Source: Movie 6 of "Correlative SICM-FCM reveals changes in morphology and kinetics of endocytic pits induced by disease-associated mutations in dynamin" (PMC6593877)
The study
The authors combine scanning ion conductance microscopy (SICM) with fluorescence confocal microscopy on living cells, to test what dynamin 2 mutations linked to centronuclear myopathy do to single clathrin-coated pits. They use patient skin fibroblasts and Cos-7 cells expressing mutant dynamin.

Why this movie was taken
It shows the surface of a living skin fibroblast from a patient with the heterozygous p.R522H mutation (dynamin PH domain), transfected with GFP-tagged clathrin light chain (CLC-GFP). Left panel: SICM topography of the apical membrane in grey, lower areas darker and higher areas lighter, so a pit appears as a dark spot. Right panel: CLC-GFP fluorescence (green) from the same area, recorded in the same scan. Imaging was at about 28 °C. No clock or scale bar is printed; frame interval and field size are not stated for the movie.

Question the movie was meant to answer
How do the membrane surface and the clathrin signal change over time at clathrin-coated pits in this patient's cell?

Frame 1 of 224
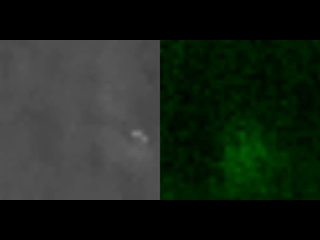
The apical membrane of this patient fibroblast takes up cargo through clathrin-coated pits. In the usual scheme, AP2 adaptors bind PI(4,5)P2 and cargo and recruit clathrin triskelia, the lattice grows as the membrane curves inward, and dynamin 2 assembles around the neck and uses GTP hydrolysis to cut the vesicle free. Dynamin's PH domain docks it on PI(4,5)P2 and helps control its assembly and GTPase activity. Because p.R522H lies in that domain and is heterozygous, mutant and normal subunits can mix in the same polymer, which could alter how long pits stay open or how they close. The scan tests this by pairing the pit's opening, seen in topography, with its coat, reported by CLC-GFP.

At the start, clathrin is concentrated in one weak, diffuse patch above a noisy background, while the membrane over it is gently uneven with no sharp, round depression. So no open pit can be assigned to this clathrin yet. The patch could be an early or flat coat, a coat whose opening is too narrow to resolve, or clathrin deeper in the cell, such as on endosomes. Beside it, the membrane carries a small raised feature, probably a short protrusion or attached particle, without a matching clathrin peak.

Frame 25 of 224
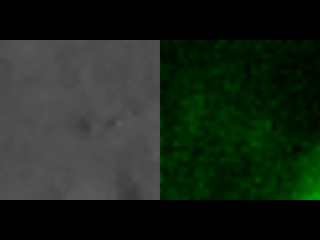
The membrane now opens two small depressions while the clathrin patch beside them is lost, so topography and coat do not change together here. By frame 4 one depression lies at the patch's edge and the other against the raised feature, and both are clear at frame 8, when CLC-GFP is still concentrated. The patch loses most of its signal in one scan, between frames 8 and 11, yet both depressions remain. They become much fainter around frame 22 and are clear again at 25, having shifted together with probable drift or cell movement.

If that clathrin coated the nearer pit, its coat disassembled or left while the opening stayed, as might happen if closure or scission stalled or aborted. But the two are slightly offset, so the patch may instead have been an endosome leaving the focal plane, and the depressions non-clathrin pits such as caveolae. This does not yet implicate p.R522H.

The raised feature reshapes and shrinks, favouring a membrane protrusion. New clathrin brightens at the field's edge near another shallow depression, arguing against bleaching alone.

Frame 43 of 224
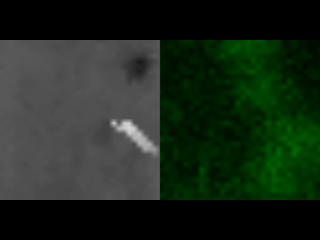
The membrane now builds a prominent protrusion, while its pits and clathrin still follow separate courses. The raised feature, two weak points near frame 34, brightens and joins into a long, straight ridge by frame 43. This rapid regrowth supports a cell-made protrusion, probably an actin-supported microvillus or filopodium lying along the surface; CLC-GFP shows no matching rod.

A larger, deeper pit comes in at the field's edge around frame 37 and lies fully in view by frame 40. The membrane has been drifting in that direction, so the pit may have existed already. CLC-GFP is weak directly over it, with a diffuse patch to one side, so a coat cannot be assigned unless the two channels are displaced. Meanwhile the first depression stays shallow and hardly changes in depth, and the one against the protrusion is lost where the ridge grows, so it may be covered rather than closed.

The edge clathrin spreads inward as a broad haze while its neighbouring depression moves out of view. This mismatch weakens the suggested link between them and favours deeper clathrin, perhaps on endosomes.

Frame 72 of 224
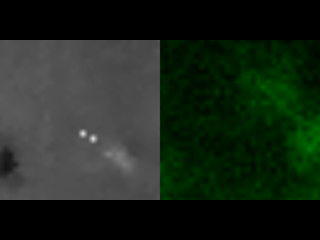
The membrane closes one pit as another opens, and neither follows a clear clathrin signal. The large pit is deep at frame 43, shallower by 53, and gone by 62. It moves toward the field's edge, but it has already lost depth while well inside, so closure or flattening probably contributes. No CLC-GFP peak forms over it. Clathrin-independent closure or a coat too weak to detect would both fit, and scission cannot be inferred. The older shallow depression also disappears by 67.

On the opposite side, a small pit at frame 57 becomes wider and darker by 72. It is cut by the field's edge, so some of this may be pit entry, and the CLC-GFP beside it is faint.

The protrusion breaks up, nearly leaves by 57, lies long and thin at 67, then becomes two points and a low mound. Rather than the simple regrowth suggested earlier, this may be a flexible, swaying protrusion, with line-by-line scanning fragmenting its shape. The clathrin haze persists and shifts independently, still favouring deeper endosomes.

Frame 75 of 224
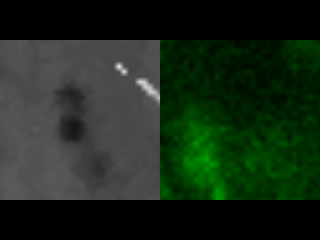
This interval exposes a pit-rich stretch of membrane rather than clearly showing new pits being made. The protrusion jumps a long way in one direction and the clathrin haze leaves on the same side, so the cell or scan area has probably shifted. The pit cut off at the field's edge in frame 72 may be one of the three depressions now in view, which means its apparent widening may have been largely entry, as suspected. Two lie almost in contact, one deep and compact, the other irregular and shallower, with a third, fainter one nearby. They could be neighbouring pits at an endocytic hot spot, but their depths alone do not give their stages.

CLC-GFP forms a brighter elongated patch beside this group, roughly parallel to it but displaced from the deepest pit. It could be clathrin plaques or endosomes next to the pits, or coats on them if the two channels are slightly misregistered, so the pits cannot yet be called clathrin-coated.

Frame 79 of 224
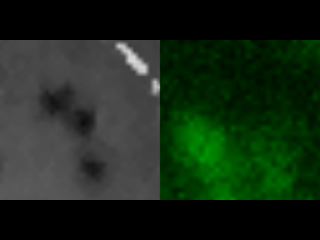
The membrane keeps all three neighbouring pits open, and the two shallower ones now deepen. The irregular depression becomes almost as dark as its partner, and the faint third pit contracts into a compact, well-defined opening. This supports active remodelling of pits already present, probably stronger inward curvature, though wider mouths that admit the probe better would look similar.

The pits do not shift as one block. The close pair swings round with its spacing roughly kept, while the third barely moves, so whole-field drift alone is not enough. Local membrane movement or scan distortion could contribute, as could replacement of one pit by another, so their identities are likely but not certain.

CLC-GFP stays about as bright at its peak and becomes a more rounded patch beside the pits. Its brightest part shifts slightly in the same direction as the middle pit and stays at nearly the same distance from it. Coats seen through a constant displacement between the channels therefore remain a good explanation, as does a plaque linked to the pits; the patch is too broad to give one coat to each pit. None of the pits has closed, so scission cannot be judged here.

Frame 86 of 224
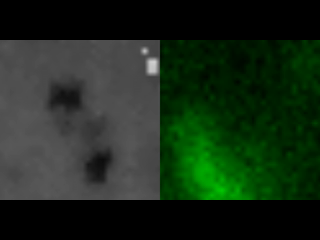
The membrane closes or flattens the middle of its three neighbouring pits while keeping the outer two open. The middle pit, dark at frame 79, is reduced by frame 83 to a faint groove linking the other two, and only shallow traces remain at 86. Because its neighbours move much less than it fades, drift cannot explain the loss, though its merging with the upper pit is not fully excluded. The residual dip suggests flattening, or a mouth narrowing until the probe cannot enter; it does not show scission.

The outer pits persist, and by frame 86 the lower one is larger and darker and the upper one has widened again. Neighbouring pits therefore change independently, pointing to local control of curvature rather than a shared change in membrane tension.

CLC-GFP stays displaced to one side of the pits, but its patch lengthens along the same direction as the row. Its brightest part moves to the end beside the lower pit and becomes brighter while that pit deepens, which fits more clathrin gathering there. Beside the closing pit the signal neither bursts nor falls, so no uncoating is seen with its closure. Displaced coats or a linked plaque fit this well, but the band is too broad to assign a dynamin-dependent step to any one pit.

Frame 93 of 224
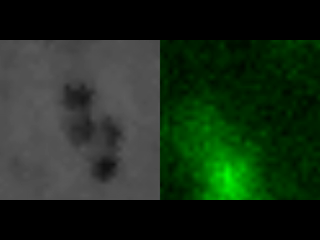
The membrane reopens the middle of its pit cluster, which now has four depressions. The two shallow traces left at frame 86 persist at 91, then deepen quickly by 93 into two distinct, medium-depth depressions. The lost middle pit had therefore probably flattened or narrowed rather than pinched off, although new pits forming at the same hot spot would look similar. The outer pits stay open, but the lower one is smaller by 93. That could be a narrowing mouth or partial flattening. The protrusion leaves the field on the side toward which the pits shift, so some drift contributes, but drift cannot explain the deepening.

CLC-GFP, still a diffuse band at 91, is concentrated by 93 into a brighter patch beside the lower pit, while the rest of the band dims. Local clathrin assembly or a clathrin-bearing endosome entering focus would both fit. Because the patch lies level with the lower pit and the band runs parallel to the cluster, channel misregistration remains possible. The clathrin still cannot be assigned to any pit, nor the reopening to mutant dynamin.

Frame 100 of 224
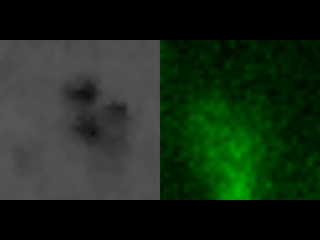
The membrane now flattens or closes the lowest pit of the cluster while the middle pit deepens. The lowest pit, compact and dark at frame 93, is clearly shallower by 97, and by 100 only a broad, faint trough remains near its position. It fades well inside the field as its neighbours stay open, so drift cannot explain the loss. The right-hand pit weakens, then appears closer to the upper pit; it may have shifted, or been replaced by a new opening.

This time the clathrin falls as well, but less steeply: the CLC-GFP patch beside the lowest pit is only a little dimmer at 97, when that pit is already fading, and about a quarter dimmer and more diffuse by 100. Closure followed by partial uncoating would give this order, as would an aborted pit losing some of its coat. However, the brightest part lies at the field's edge, so a patch moving out of view also fits. The coincidence strengthens the possibility that the clathrin coats these pits and is displaced only by the channel alignment, but it does not show scission or a p.R522H effect.

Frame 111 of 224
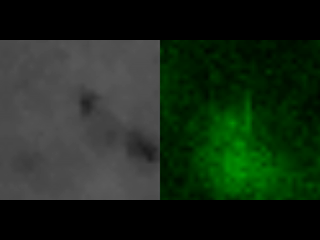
The membrane flattens or narrows the middle pit and opens a deep depression farther out in the cluster. The middle pit is still dark and compact at frame 104, shrinks by 109, and by 111 only shallow traces remain near it. The right-hand pit spreads into a broad, shallow basin by 104. The new depression is absent in one scan (109) and fully dark in the next (111). The upper pit, though smaller, moves far less meanwhile, so drift alone cannot explain this. It may be rapid reopening of the basin's faint outer trough or a new opening; cargo uptake is not shown.

CLC-GFP spreads by 104 and gathers into a broad mass at 109 without restoring the lowest pit, which weakens the closure-then-uncoating reading at frame 100. The mass is about as wide as the basin and its pits together, displaced to one side, so several unresolved coats or a plaque under the whole cluster fit better than one coat. It then dims at 111 with no peak that matches the new depression, so that opening may begin with little clathrin. The straight, very narrow streak is probably a scan artefact, not a clathrin tubule.

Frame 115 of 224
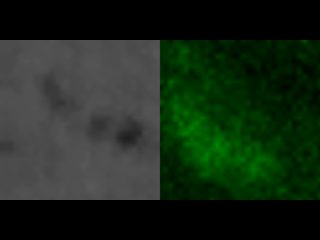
The membrane partly reopens its middle pit while the upper one flattens, so neighbouring pits still change depth independently. The upper pit, compact and dark at frame 111, is a long, shallow groove by 115. The middle trace deepens into a distinct depression, and the newly opened outer pit stays deep and becomes rounder. The pits and the isolated shallow dip all shift in the same general direction, so the cell or scan area has probably moved. The upper pit seems to travel farther, which may be stretching of the groove or replacement by another opening. Drift does not explain these opposite depth changes, and scission still cannot be inferred.

CLC-GFP moves in a similar direction and spreads into a band parallel to the pit row, offset to one side. This shared shift modestly favours clathrin tied to the cell surface, either a plaque beside the pits or misregistered coats, over freely moving endosomes. The narrow streak is gone, consistent with an artefact.

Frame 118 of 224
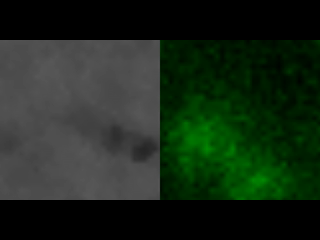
The membrane almost completely flattens its upper groove while the middle pit deepens again, continuing the opposite depth changes seen at frame 115. By 118 the groove is only a broad, faint trough leading into the middle pit, which is now slightly darker and more compact. The outer pit stays open and deep. The two open pits travel together with their spacing nearly kept, as expected if the cell surface or scan area moves. The isolated dip hardly joins in, so the shift is not uniform, and local membrane movement, scan distortion or a replaced dip could explain that. The middle pit's repeated recovery suggests a persistent site that curves or opens more than once, rather than one pit proceeding to scission.

CLC-GFP separates into a broad upper mass and a tighter lower patch, and its pattern as a whole moves the same way and about as far as the open pits. That further favours surface-linked clathrin, either displaced coats or a plaque. At the displacement seen at 115, the lower patch belongs to the two open pits together and the upper mass to the flattened groove. Clathrin would then outlast curvature at the groove, as a flat coat or a pit too narrow to enter would.

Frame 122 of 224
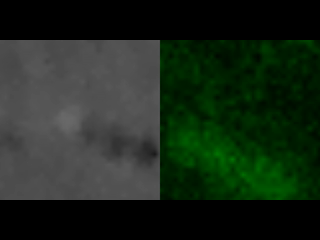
The membrane now pushes up a small, rounded swelling at the upper end of the pit row, over part of the groove that had nearly flattened by frame 118. The neighbouring pits barely move, so the swelling probably formed locally rather than drifting in. In other SICM and high-speed AFM work, a one-sided, actin-dependent swelling often grows over a clathrin-coated pit and closes it [PMC5953504]. That could be happening here, but the groove flattened before the swelling appeared, and a short microvillus or a deformation from below would look similar. Closure is also incomplete: the rest of the trough survives as a small dip between the swelling and the middle pit. The middle and outer pits stay open, with softer margins.

CLC-GFP loses its two distinct concentrations and becomes a dimmer, continuous band, again parallel to the pit row but offset from it. Its total falls by about a third in this one scan. The part that would belong to the groove weakens, which fits a coat lost as the site closes, but the band beside the open pits dims too. The loss is therefore not specific to the swelling, and a focus change or a reorganising plaque would also fit, so scission cannot be assigned.

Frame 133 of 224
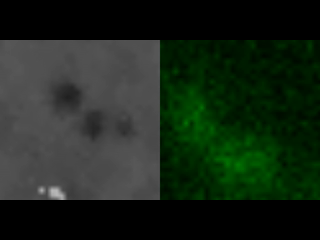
The membrane reopens the upper end of its pit row, so the swelling there did not seal the site. By frame 126 the swelling is gone and the small dip beside it has deepened. By 133 it is a large, dark pit, clearly separated from the middle one. In high-speed AFM work, pits closed by such a swelling tended not to reopen [PMC5953504], so a transient ruffle or bulge fits better than the closure considered at frame 122. The outer pit instead becomes shallower by 126 and fades a little more by 133, so depth is still controlled pit by pit. The early shift is nearly shared by all three, probably drift, but the later separation from the middle pit is local.

CLC-GFP shifts with the row up to 126, then divides into two masses as the upper pit separates. The upper mass moves the same way as that pit. This strengthens the case for surface-linked clathrin, either misregistered coats or a plaque alongside, without proving it. The outer pit's fading has no clear matching clathrin loss, so scission remains unassigned. Bright, raised points re-enter at the field's edge, possibly the earlier protrusion.

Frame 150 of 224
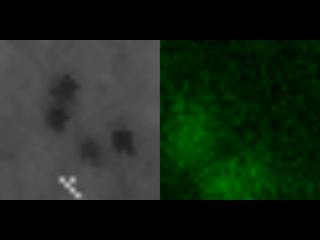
The membrane keeps this endocytic hot spot active, opening pits beside existing ones rather than clearing it. The outer pit, nearly lost at frame 136, forms a shallow trough joined to the middle pit at 141–144, separates by 147, and is deep at 150 while the middle one becomes shallower. The upper depression stretches by 144, is single again at 147 and two-lobed at 150, so a second pit has probably opened against it. Reversible curvature or mouth opening fits; scission is not shown.

CLC-GFP stays in two masses matching the two pit groups. Both shift with the pits, especially between 147 and 150, at roughly the same offset, and the lower mass is compact while its pits are joined, then broadens as they separate. Misregistered coats or a linked plaque now fit better than free endosomes.

The protrusion lies long at 136, sinks to a faint rise by 144, then returns as fragments, without matching clathrin, consistent with a mobile actin-supported fold or filopodium.

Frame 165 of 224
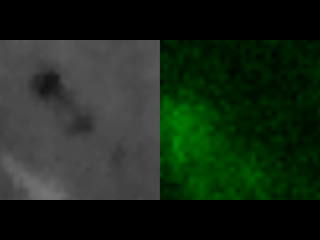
The membrane concentrates curvature at the upper end of its hot spot as the lower end flattens. The upper pit's lower lobe and the middle pit shallow by frame 155 and are nearly lost at 160, while the outer pit lingers until 165 as a faint trace. Meanwhile the remaining upper pit stays deep and becomes darker. A faint depression beside it at 160 becomes a trough at 163 and a compact pit at 165, at a position none of the fading pits clearly occupied, so probably a new opening.

CLC-GFP follows this unevenly: the lower mass is still bright at 155, when its pits are already shallower, then dims, while the upper mass persists and broadens. Coat loss after closure or an aborted pit would fit, and this further supports misregistered coats or a linked plaque, but scission is not shown.

The protrusion, a sharp ridge at 155, softens to a low, broad rise by 165 without matching clathrin, consistent with a fold settling into the surface.

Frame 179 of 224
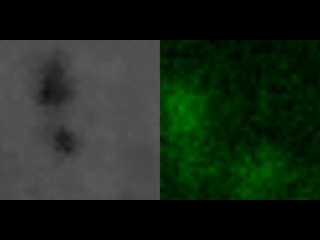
The membrane adds a pit to its hot spot by deepening the groove between two existing ones, and then shifts the deepest point onto it. The shallow trough between the upper and lower pits at frame 165 becomes a second lobe by 170 and a distinct pit by 172. By 177 it is as dark as the upper pit, which softens by 179 into a diffuse tail joined to it. The lower pit, faint at 165, stays open and compact, supporting the view that it was a new opening. The outer trace is lost by 172.

CLC-GFP stretches into a band along the row and turns with it by 177, further favouring misregistered coats or a linked plaque. The match is incomplete: at 179 the band dims beside the still-open lower pit. A separate patch persists from 165 to 179 with little change in brightness, and at the cluster's usual displacement it lay beside the outer pit. Its clathrin therefore seems to outlast that opening, as an uncoating vesicle, a flat coat or a pit too narrow to enter would; an endosome is also possible. Scission is still not shown.

The protrusion has flattened or left by 172.

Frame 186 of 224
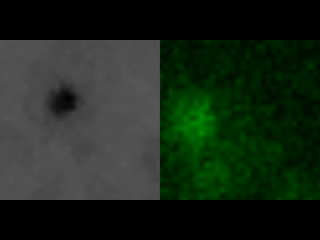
The membrane now draws its hot spot into one deep pit as the lower pit flattens or narrows. The diffuse tail above the upper pit disappears by frame 183, leaving a broad, darker depression that becomes rounder and darker still by 186. The lower pit fades in the same period to a faint dip. Both sites shift in a similar direction, probably drift, but their opposite depth changes are local.

CLC-GFP stays concentrated beside the deep pit and is somewhat brighter at 186, moving with it at almost the same offset. This strengthens the case for misregistered coats or a linked plaque. Beside the lower pit, clathrin is as bright at 186 as at 183 although the pit has almost gone. The coat has therefore not come off with the opening. A vesicle not yet uncoated, an aborted pit left as a flat coat, or a mouth too narrow for the probe would all fit, and the residual dip means scission is not shown.

The separate clathrin patch fades by 186, after the outer pit beside it had closed. Delayed uncoating, loss of an abortive flat coat or a departing endosome would fit.

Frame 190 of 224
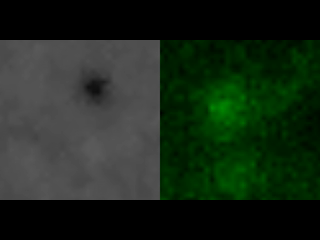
The membrane keeps its deep pit open but begins to reduce it, while the coat signal paired with it persists. The pit's dark core is smaller at frame 190 and its margin has softened into a shallow slope, consistent with partial flattening or a narrowing mouth. The pit and the main CLC-GFP mass travel far in the same direction, so the cell or scan area has probably shifted. Their offset is nearly unchanged over this large move, which is further support for misregistered coats or a linked plaque. The clathrin is about as bright as before and somewhat more compact, so no uncoating accompanies the pit's shrinkage yet.

The residual dip of the lower pit is now essentially gone, yet a diffuse clathrin patch remains on that side and is no dimmer than at 186. A flat coat left on the membrane, a vesicle still coated just beneath it, or an endosome would fit. The patch also shifts less than the main mass, and not in the same direction, so it may no longer be tied to the same piece of membrane. Scission is still not shown.

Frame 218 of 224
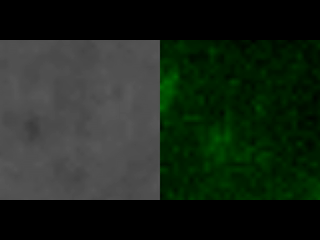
The membrane finally closes or flattens its last deep pit, and the clathrin paired with it outlasts the opening. The pit becomes shallower and irregular by frames 195–199, is a faint spot at 204, and is essentially gone by 209. It fades well inside the field, so drift cannot explain the loss. The main CLC-GFP mass travels with it at nearly the same offset and dims as it shallows, but remains diffuse at 209 and compact at 213, weakening further by 218.

This order fits closure, with uncoating afterwards (elsewhere by auxilin and Hsc70), and so is compatible with scission. The gradual shallowing and lingering clathrin would equally fit an aborted pit leaving a flat coat, so neither a dynamin-driven cut nor a p.R522H delay is shown.

The lower clathrin patch stays bright to 204, then disappears by 209 while the main mass barely moves, so probably a disassembling flat coat or a departing endosome. A shallow dip persists away from the lost pit, and new clathrin at the field's edge has no clear partner pit.

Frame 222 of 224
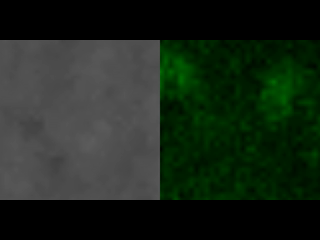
The membrane loses the rest of the clathrin left at its last closed pit, while new clathrin gathers elsewhere without opening a deep pit. The weak central CLC-GFP mass falls to background by frame 222, completing the order seen earlier: opening first, coat afterwards. Other clathrin brightens meanwhile, so bleaching alone is unlikely. Uncoating after closure and disassembly of an aborted flat coat still fit equally, and scission is not shown.

A broad new CLC-GFP patch appears well inside the field, where the membrane shows no depression that stands out from its normal unevenness. It may be early flat-coat or plaque assembly, or an endosome rising into focus. The edge clathrin also extends inward, although the main surface dip barely moves, so a shared drift does not explain it.

That dip broadens and softens as a second, lower one becomes more compact at a somewhat different place, so it may be a new dip. Neither has a CLC-GFP peak, and one fixed offset cannot pair both dips with the two patches, so clathrin-independent depressions or undetectable coats are plausible here.

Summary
Clathrin-coated pits form when adaptors and clathrin gather on PI(4,5)P2-rich membrane and the membrane curves inward; dynamin normally cuts the neck, and the coat then comes off. In this patient fibroblast, the apical membrane starts nearly smooth, with one diffuse CLC-GFP patch (frame 1). Small pits appear and fade without a reliable clathrin partner (25–72). A pit-rich patch then comes into view (75–79) and stays active until about frame 209. The file holds 63 different scans, each shown for three or four frames, so many changes happen between one scan and the next. Neighbouring pits deepen, flatten and reopen independently: the middle pit is nearly lost at 86 and recovers by 93; the upper pit flattens at 115–118 and is deep again by 133. From 75 to about 204, CLC-GFP repeats the outline of the pit group at a nearly constant displacement and moves with it. Pits in the R465W patient's fibroblast also have clathrin shifted to the same side, so the displacement is probably mostly channel misalignment and the cluster probably clathrin-coated. The last deep pit is gone by 209, and its clathrin is lost by 222. Only shallow dips and new clathrin elsewhere remain.

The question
The movie answers this partly. It clearly shows a long-lasting endocytic hot spot whose openings change depth repeatedly (79–93, 111–133, 150–186). Its clathrin belongs to the pit group as a whole, as their shared moves show (111–118, 147–150, 186–190), but the signal is too broad to follow single coats. Clathrin tends to outlast the opening: at the outer pit (172–186), the lower pit (183–190) and the last deep pit (209–222). That order fits closure before uncoating, and the authors' caption reads the movie as nucleation, maturation and closure of clustered pits. Flattening or abortion that leaves a flat coat would look alike, so scission is not shown. Clathrin also appears without matching pits (222). Without dynamin labelling, stated timing or a matched control cluster, none of this can be attributed to p.R522H.

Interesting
1. Pits reappear at nearly the same sites (86–93, 118–133). High-speed AFM has shown coated pits reopening within about 10–70 s, with clathrin falling and rising again [PMC5953504]; here clathrin stays bright through the 86–93 reopening. A persistent plaque may support repeated curvature. Reopening is moderately certain, the same pit's identity less so. Faster SICM with AP2 and clathrin labelling, followed by correlative platinum-replica electron microscopy, could test it.

2. Neighbouring pits change depth in opposite directions (79–86, 93–100, 183–186). This suggests local control, perhaps by actin or curvature proteins, rather than shared tension. The opposite changes are fairly certain, the cause is a guess. Labelled actin, Arp2/3 inhibition and mild osmotic tension changes could separate these explanations.

3. A small swelling rises over the flattened upper groove in a single scan at 122, as the cluster's clathrin drops by about a third; it is gone by 126, and a deep pit stands there by 133. It could be a failed actin-driven closure or an unrelated ruffle. This was seen once, so confidence is low. Simultaneous SICM with actin and dynamin 2 labels, in patient and control cells, could show whether such attempts recur and whether the mutation makes them fail more often.

